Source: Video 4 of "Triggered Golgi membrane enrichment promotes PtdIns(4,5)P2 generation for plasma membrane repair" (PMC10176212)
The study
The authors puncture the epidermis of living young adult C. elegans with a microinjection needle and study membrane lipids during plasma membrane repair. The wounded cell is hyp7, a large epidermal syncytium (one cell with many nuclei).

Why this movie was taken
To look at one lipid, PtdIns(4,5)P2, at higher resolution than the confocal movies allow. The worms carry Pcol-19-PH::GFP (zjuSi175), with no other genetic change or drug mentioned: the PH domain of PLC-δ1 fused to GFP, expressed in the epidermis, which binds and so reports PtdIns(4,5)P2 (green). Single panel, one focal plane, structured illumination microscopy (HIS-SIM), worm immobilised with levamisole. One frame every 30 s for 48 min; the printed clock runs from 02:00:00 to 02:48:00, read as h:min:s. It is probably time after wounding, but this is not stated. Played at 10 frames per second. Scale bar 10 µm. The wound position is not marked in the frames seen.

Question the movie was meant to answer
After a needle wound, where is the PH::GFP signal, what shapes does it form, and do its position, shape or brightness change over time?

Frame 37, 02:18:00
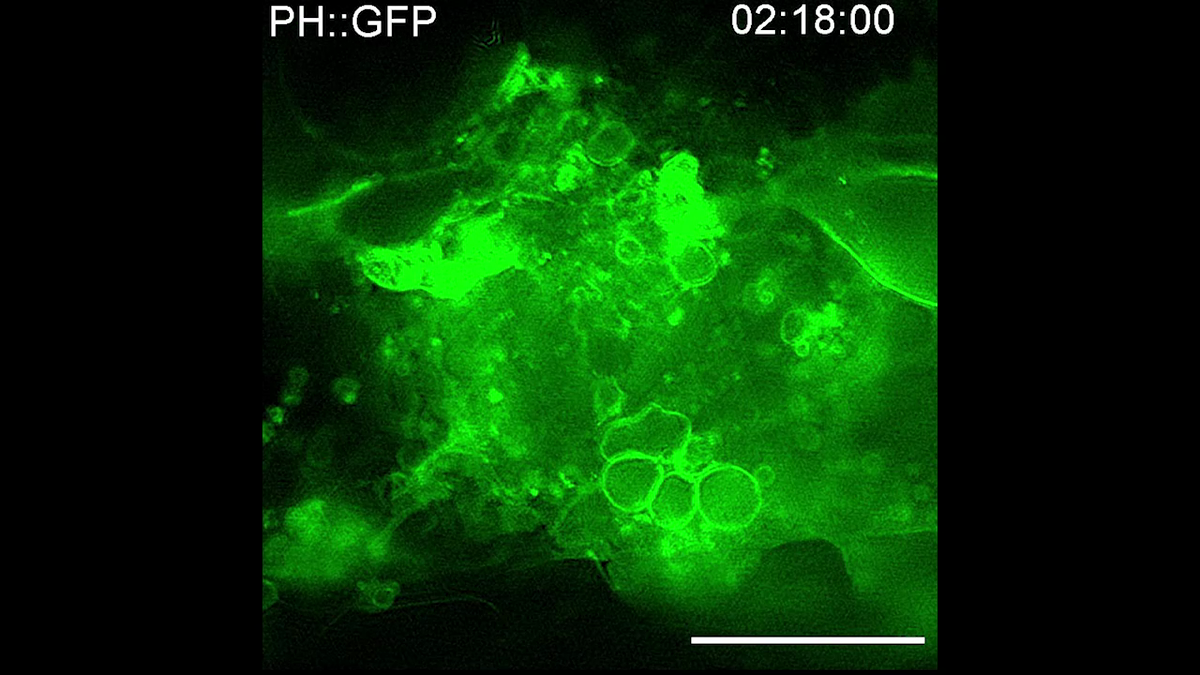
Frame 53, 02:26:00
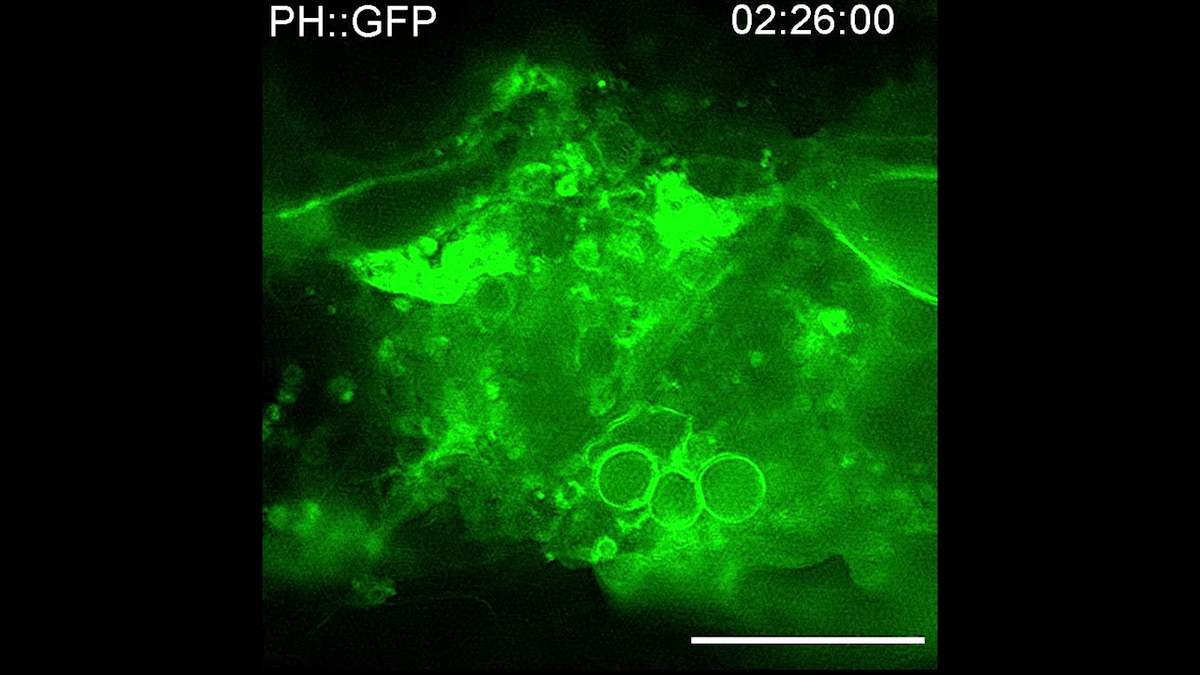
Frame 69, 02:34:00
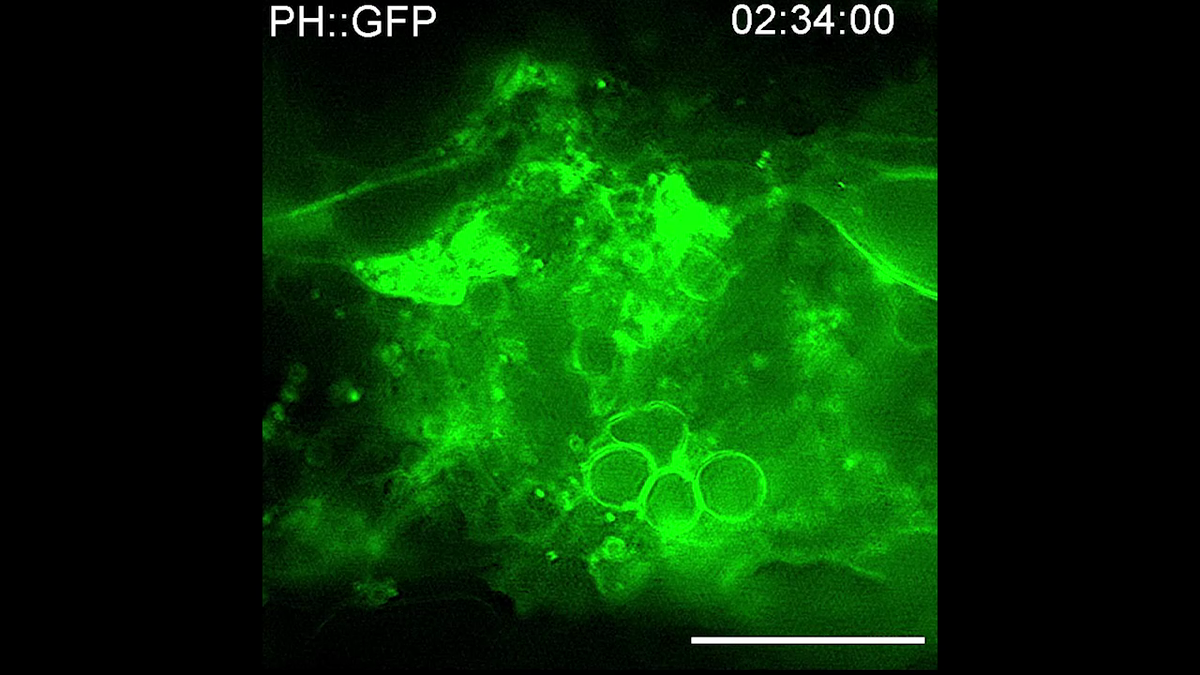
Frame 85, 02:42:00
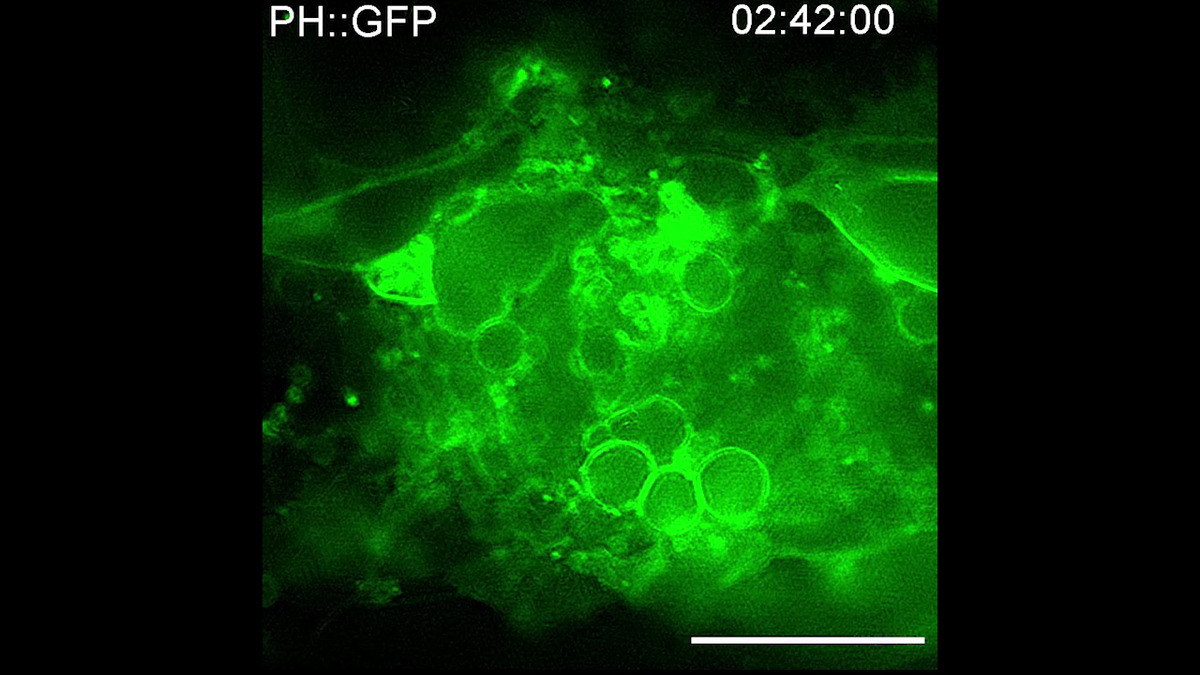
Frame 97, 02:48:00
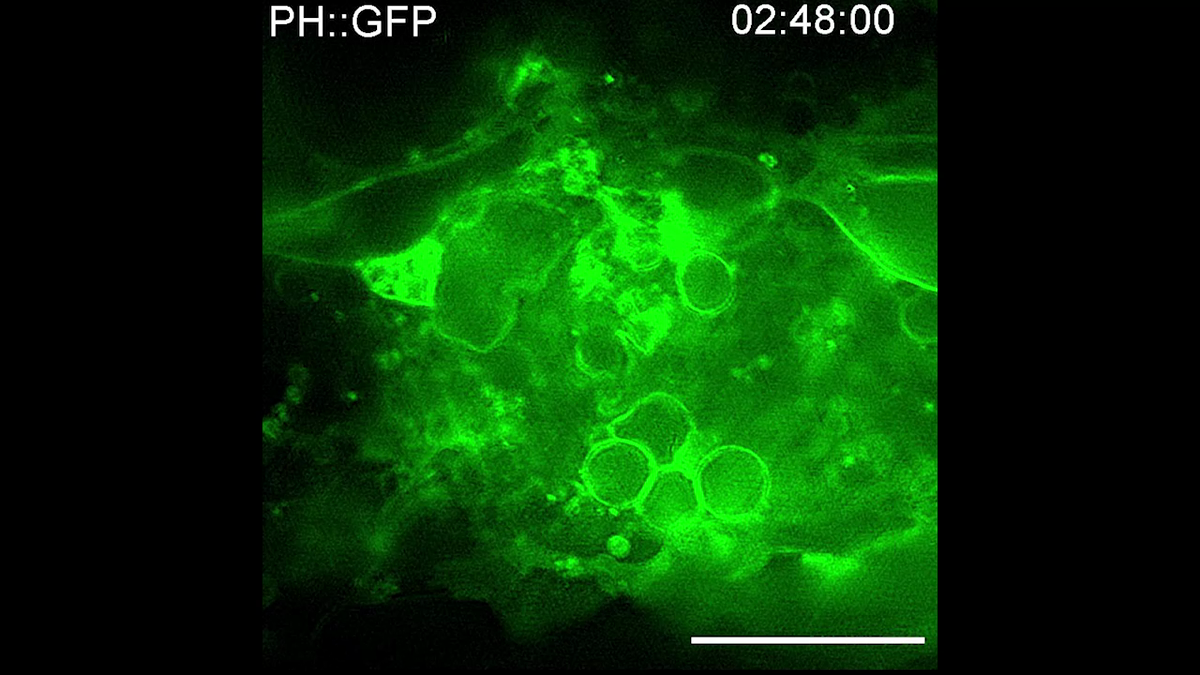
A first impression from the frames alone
A packed membrane mass is replaced by a large smooth-walled pocket in two abrupt steps. Seen: the inner end of the mass retreats between 02:37:30 and 02:38:00. It holds for about 3 min, then a pocket about 7 by 6 µm replaces the inner half between 02:41:00 and 02:41:30. The surviving half keeps its brightness and faces the pocket along an almost straight facet. Minutes of rest broken by changes faster than one frame interval look like threshold events (rupture of a tether or septum, or fusion with a hidden compartment) rather than steady swelling. Inference: if packed folds supplied the wall, the mass is a membrane reservoir. Nothing here shows this directly, and the mass may have been pushed out of plane.

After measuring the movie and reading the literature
Wound-site pocket opens in two sudden jumps
In one movie of one healing worm, about 2 hours 40 minutes after wounding, a smooth-walled pocket takes the place of half of a bright membrane clump in two sudden jumps, and at the second jump material on two of the three sides measured is pushed outward.

What cannot be settled comes first: this is one event in one animal and one focal plane, and the tests of cause (z-stacks, a lumen marker, faster frames, more worms) cannot be made from these files.

Two to three hours after a needle wound, this worm's epidermis carries clumps of PtdIns(4,5)P2-rich membrane and many smooth ring vesicles. One elongated clump loses its inner half late in the movie and a smooth pocket stands in its place. The first reader saw two abrupt steps. The pixels agree.

The clump's area is flat near 14 µm² for ten minutes. It drops to 12 between frames 76 and 77, rests about three minutes, then falls from 11 to 6 between 83 and 84 and stays there. The raw saturated fraction of its inner half falls at the same two frames, to zero at the second. Kymographs show both breaks, and a scan ranks them as the two largest local steps of the movie. The rest of the field does not jump, shift or blur at the second step; the first is less clean.

Across the second step, tissue below the pocket moves outward in three successive frames, the three largest such movements of the film, and tissue at upper left moves outward once. Tissue to the right does not. The vesicle beneath moves down at least 0.65 µm, and perhaps 1.25. The clump's outer tip also moves out about 1 µm, but mostly regains a position it held eight minutes of frames earlier or less. So there was real lateral movement, not just refocusing, and below the pocket it went on for about a minute. Traced area rose from roughly 10 to 28 µm², then held.

The cause is inferred. A rimmed dim compartment already existed after step one, so its sudden enlargement, perhaps by fusion or loss of a wall, fits best at about even odds. One-sided pushing keeps movement of a large body through the plane a serious rival. The reservoir idea is untested: part of the wall predates step two, and saturation forbids counting membrane or testing whether the surviving half kept its brightness. The interior is no darker than cytoplasm, so even a lumen is unproven.

The paper says wound vesicles enlarge over time and cites this movie. Its figure of the movie ends at 160 min, before the main jump, and does not mark the first. None of four other wounded movies, less resolved and mostly earlier, shows a counterpart. Membrane stores that open suddenly are known elsewhere. What is left as new is the stepwise form of one enlargement: real, not described in the passages read, and of moderate interest.

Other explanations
1. Local out-of-plane movement (about 30%). An already large compartment slides or rolls into the plane and shoves the mass up or down. FOR: single plane; one-sided spreading (below and upper left, not right) fits a tilted entry as well as swelling. AGAINST: the change is local, sharpness elsewhere does not jump, and spreading below lasts about 1 min. Cannot be excluded without z.

2. Membrane reservoir: packed folds unfold to give the wall (about 12%). FOR: mass is lost where wall appears; the mass looks like packed membrane at frame 1. AGAINST: part of the wall already existed after step one. Untestable: saturation forbids a membrane budget. My earlier argument that the mass had long been shrinking is withdrawn, because normalisation affects that trend.

3. A seam-cell or cytoplasm-filled bulge rather than a lumen (about 8%; may be combined with others). FOR: interior 145, nearby cytoplasm 100-118, dark bodies 52 and 74; a smooth seam-like wedge lies to the right. AGAINST: ring vesicles read the same (140-167), and haze from top and bottom walls would do this.

4. Whole-field focus step, drift, splice or flicker: rejected for step two, unlikely for step one, which has somewhat more change elsewhere and a 0.4 px shift.

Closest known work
Nearest: PMC10176212 (source; passages opened): same movie, vesicle enlargement stated. Left as new: in one event the enlargement came in two discrete steps, the second displacing its surroundings.
PMC13762749 (passages opened): same epidermal wounds, ESCRT-III, membrane tension and vesicle recruitment; passages returned report no sudden pocket.
PMC8371123 (passages opened): plasma membrane reserves held shut by dynamin that open under lateral stress and Ca, in cultured cells; no micron-scale pocket at a wound.
PMC10651832 (passages opened): packed vesicle-built membrane store that disappears as a fungal ring cell inflates within 0.1-1 s; similar in form, different organism, no wound.
PMC11542918 (not opened; abstract start): giant single vacuole after loss of attachment.
Four searches returned no stepwise pocket opening at a wound.

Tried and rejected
Whole-field focus change, drift and repeated frames: rejected for step two; step one less clean. Flicker: steps persist in normalised traces and in raw saturated fractions. Long-term shrinkage of the mass: discarded as confounded by normalisation and saturation. Membrane budget: abandoned because of saturation. Outward movement on all sides: not supported, right sector shows none. Step scans of V2, V3, V7 and V10 returned large steps that I did not each trace; the three largest sites in V7 are where bright drops grow on the sheet, and V3 candidates showed no pocket. V1 scan failed on memory, only viewed. Ring-vesicle matches before frame 85 were weak (r 0.36-0.44), so its starting position is uncertain.

